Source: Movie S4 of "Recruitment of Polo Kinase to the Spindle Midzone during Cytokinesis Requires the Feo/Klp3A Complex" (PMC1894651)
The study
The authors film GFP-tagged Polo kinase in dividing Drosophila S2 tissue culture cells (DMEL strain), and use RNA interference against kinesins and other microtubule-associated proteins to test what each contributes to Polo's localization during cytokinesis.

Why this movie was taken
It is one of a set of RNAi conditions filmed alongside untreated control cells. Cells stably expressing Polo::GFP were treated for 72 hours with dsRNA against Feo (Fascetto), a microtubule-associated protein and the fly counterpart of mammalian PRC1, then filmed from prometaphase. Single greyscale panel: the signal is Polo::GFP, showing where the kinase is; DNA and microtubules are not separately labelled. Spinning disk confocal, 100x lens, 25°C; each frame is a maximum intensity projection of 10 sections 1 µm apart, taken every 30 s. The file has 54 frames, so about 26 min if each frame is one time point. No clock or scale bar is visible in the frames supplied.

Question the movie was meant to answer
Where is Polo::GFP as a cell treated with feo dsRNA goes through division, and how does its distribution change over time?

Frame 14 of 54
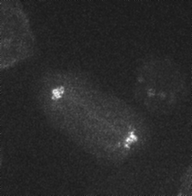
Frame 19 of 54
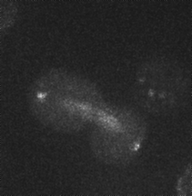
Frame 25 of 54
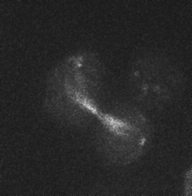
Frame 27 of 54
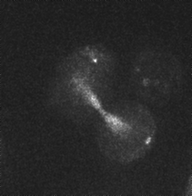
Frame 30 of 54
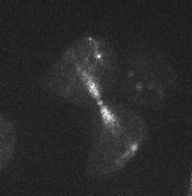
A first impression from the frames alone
Two broad Polo lobes flank a dim furrow plane before the neck is narrow, suggesting a flanking pool that does not need the core band. Seen: Polo::GFP rises along the interpolar region from frame 17. By frames 19-22 it forms two long lobes with a dimmer centre at the furrow plane, while the neck is still wide. The signal is live GFP, so antibody exclusion cannot make the gap. A shortage of microtubules in a tight neck cannot explain its start. Established: Feo and PRC1 bundle antiparallel overlaps, PRC1 can dock Plk1, and Map205 binds Polo along microtubules at mitotic exit in D-Mel cells. Notes from the control describe flanking signal beside a bright band. Inference: feo RNAi removes the core pool and exposes a flanking pool held by a different partner. The gap may also mark a zone that actively excludes this second partner, for example where other midzone proteins occupy the lattice or the microtubule state differs.

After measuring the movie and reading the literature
Polo flanks a dim midplane without Feo
In the one Feo-depleted fly cell filmed, the kinase Polo collects in two stretches of the central spindle with a dim zone about one micrometre wide between them, clear by the time the neck is about half closed; the paper already reports the missing middle and the spread along the spindle, and the film cannot say whether the dim zone lacks microtubules or lacks a way to hold Polo.

When a fly cell divides, Polo kinase normally forms a bright band where the halves of the central spindle overlap. In the one Feo-depleted cell filmed here that band does not form early. The central spindle lights up as two long stretches with a dim zone between them.

The decisive tests cannot be run: no film shows tubulin, Map205 or Aurora B, and there is no second Feo-depleted Polo film. The cause of the dim zone is therefore untested.

The two lobes are real, but the early timing is only partly confirmed. With one measure on three films, the gap is 0.53-0.60 of the weaker lobe in frames 21-25, against 0.79-0.99 in the klp3A bar and 0.91-0.97 in the pav bar. Frames 16-18 overlap those bars, and frames 19-20 are marginal once lateral signal is subtracted. By frame 21 the neck is 28 px across against daughters about 60 px wide. So the gap is clear when the neck is about half closed, rather than wide. The bundle is no narrower in the gap at frame 21, which argues against simple squeezing without excluding it. About half the excess Polo remains in the gap.

That a second Polo pool survives without the core is well supported and not new. In both control films flanks accompany the bright band, and Fig. 1 brackets them. The source paper says Polo still spreads along central-spindle microtubules without Feo (midzone loss in 12 cells), that this needs another protein, and its Fig. 2 panel at 10:00 shows the two lobes. A later paper assigns the microtubule pool to Map205 and the core to Feo.

Why the midplane is dimmer than its flanks stays open. Fewer or looser microtubules is the plainest answer, since the paper calls these spindles less robust, though Pav still forms a band. Local release is an alternative: Aurora B is known to free Polo from Map205, and without Feo nothing might recapture it. The gap resembles the Pav band in width, but in different cells. Against lasting exclusion, a Polo dot appears inside the gap from about frame 28.

One detail is not discussed in the paper: the klp3A cell has a continuous bar, not a gap, although the text treats the two depletions as alike. With one cell each, incomplete Klp3A depletion and unmatched necks, it is only a lead.

The test to run is Polo divided by tubulin along the axis after feo RNAi, with and without Aurora B inhibition. A flat ratio would mean missing microtubules; a dip that fills would mean local release.

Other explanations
1. Local release or exclusion at the midplane (about 25%). Published model: Aurora B phosphorylation of Polo T182 frees it from Map205 to reach the midbody; without Feo the freed Polo might not be recaptured. For: gap width (9-14 px) resembles the Pav::GFP band after feo RNAi (9-13 px, frames 9-24) and the control Polo band (9-11 px, frames 50-58); different cells, unaligned times. Against: about half the excess Polo stays in the gap, and a Polo dot later appears in it. Untested: no Aurora B, Map205 or tubulin data.
2. Neck squeezing (about 20%, raised after). For: the gap is secure only once the neck is about half closed, lies 0-4 px from the furrow and the bundle narrows by frames 25-30. The klp3A film cannot exclude it: its waist at the bar stays at 47 px or more. Against: at frame 21 a bundle about 13 px wide sits in a 28-px neck. The first reader's 'cannot explain its start' is too strong.
3. Noise, focus, bleaching or saturation (under 5% for frames 21-25): background steady, axis jitter leaves 0.47-0.62.
4. Residual Feo could explain the later dot, not the dip; near-complete depletion is stated for the population by western blot.

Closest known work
Nearest: PMC1894651 (opened; source). Same: core lost, spread along central-spindle microtubules kept without Feo, second MAP required. Left as new: measured timing and width of the dip in one cell, and its absence in one klp3A cell.
PMC11682627 (passages opened). Same cell type and Polo-GFP; Map205-dependent microtubule pool and Feo-dependent midbody core. Differs: removes the microtubule pool through Tws, does not remove Feo.
PMC4627215 (opened). Map205 holds unphosphorylated Polo; Aurora B phosphorylation releases it to the midbody. Differs: no Feo depletion. The primary papers it cites (Archambault 2008, Kachaner 2014) were not found by search and not read.
PMC8098747 (passages opened). PRC1 loss in human cells: early-anaphase midzones not highly disorganized, tubulin slightly decreased, late ones disorganized.
PMC6616649 (passages opened). PRC1 marks a central overlap in vitro; no Polo.

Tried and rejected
- Start at frame 17: dropped. Frames 19-20: marginal, because lateral-subtracted ratios overlap ungapped bars.
- My first report compared feo and klp3A with two slightly different measures; repeated with one measure.
- First cell-width threshold included haze and overstated the neck; replaced by shortest chord.
- Simulated-noise p values set aside as optimistic; pixels are correlated and the null is not biological.
- Late control S2, frames 71-88: core near ceiling until frame 80, only shallow dips later; not stage-matched.
- klp3A film as a neck-matched control: rejected, waist 47 px or more.
- Searches for tubulin imaging in feo RNAi cells found none beyond the source.

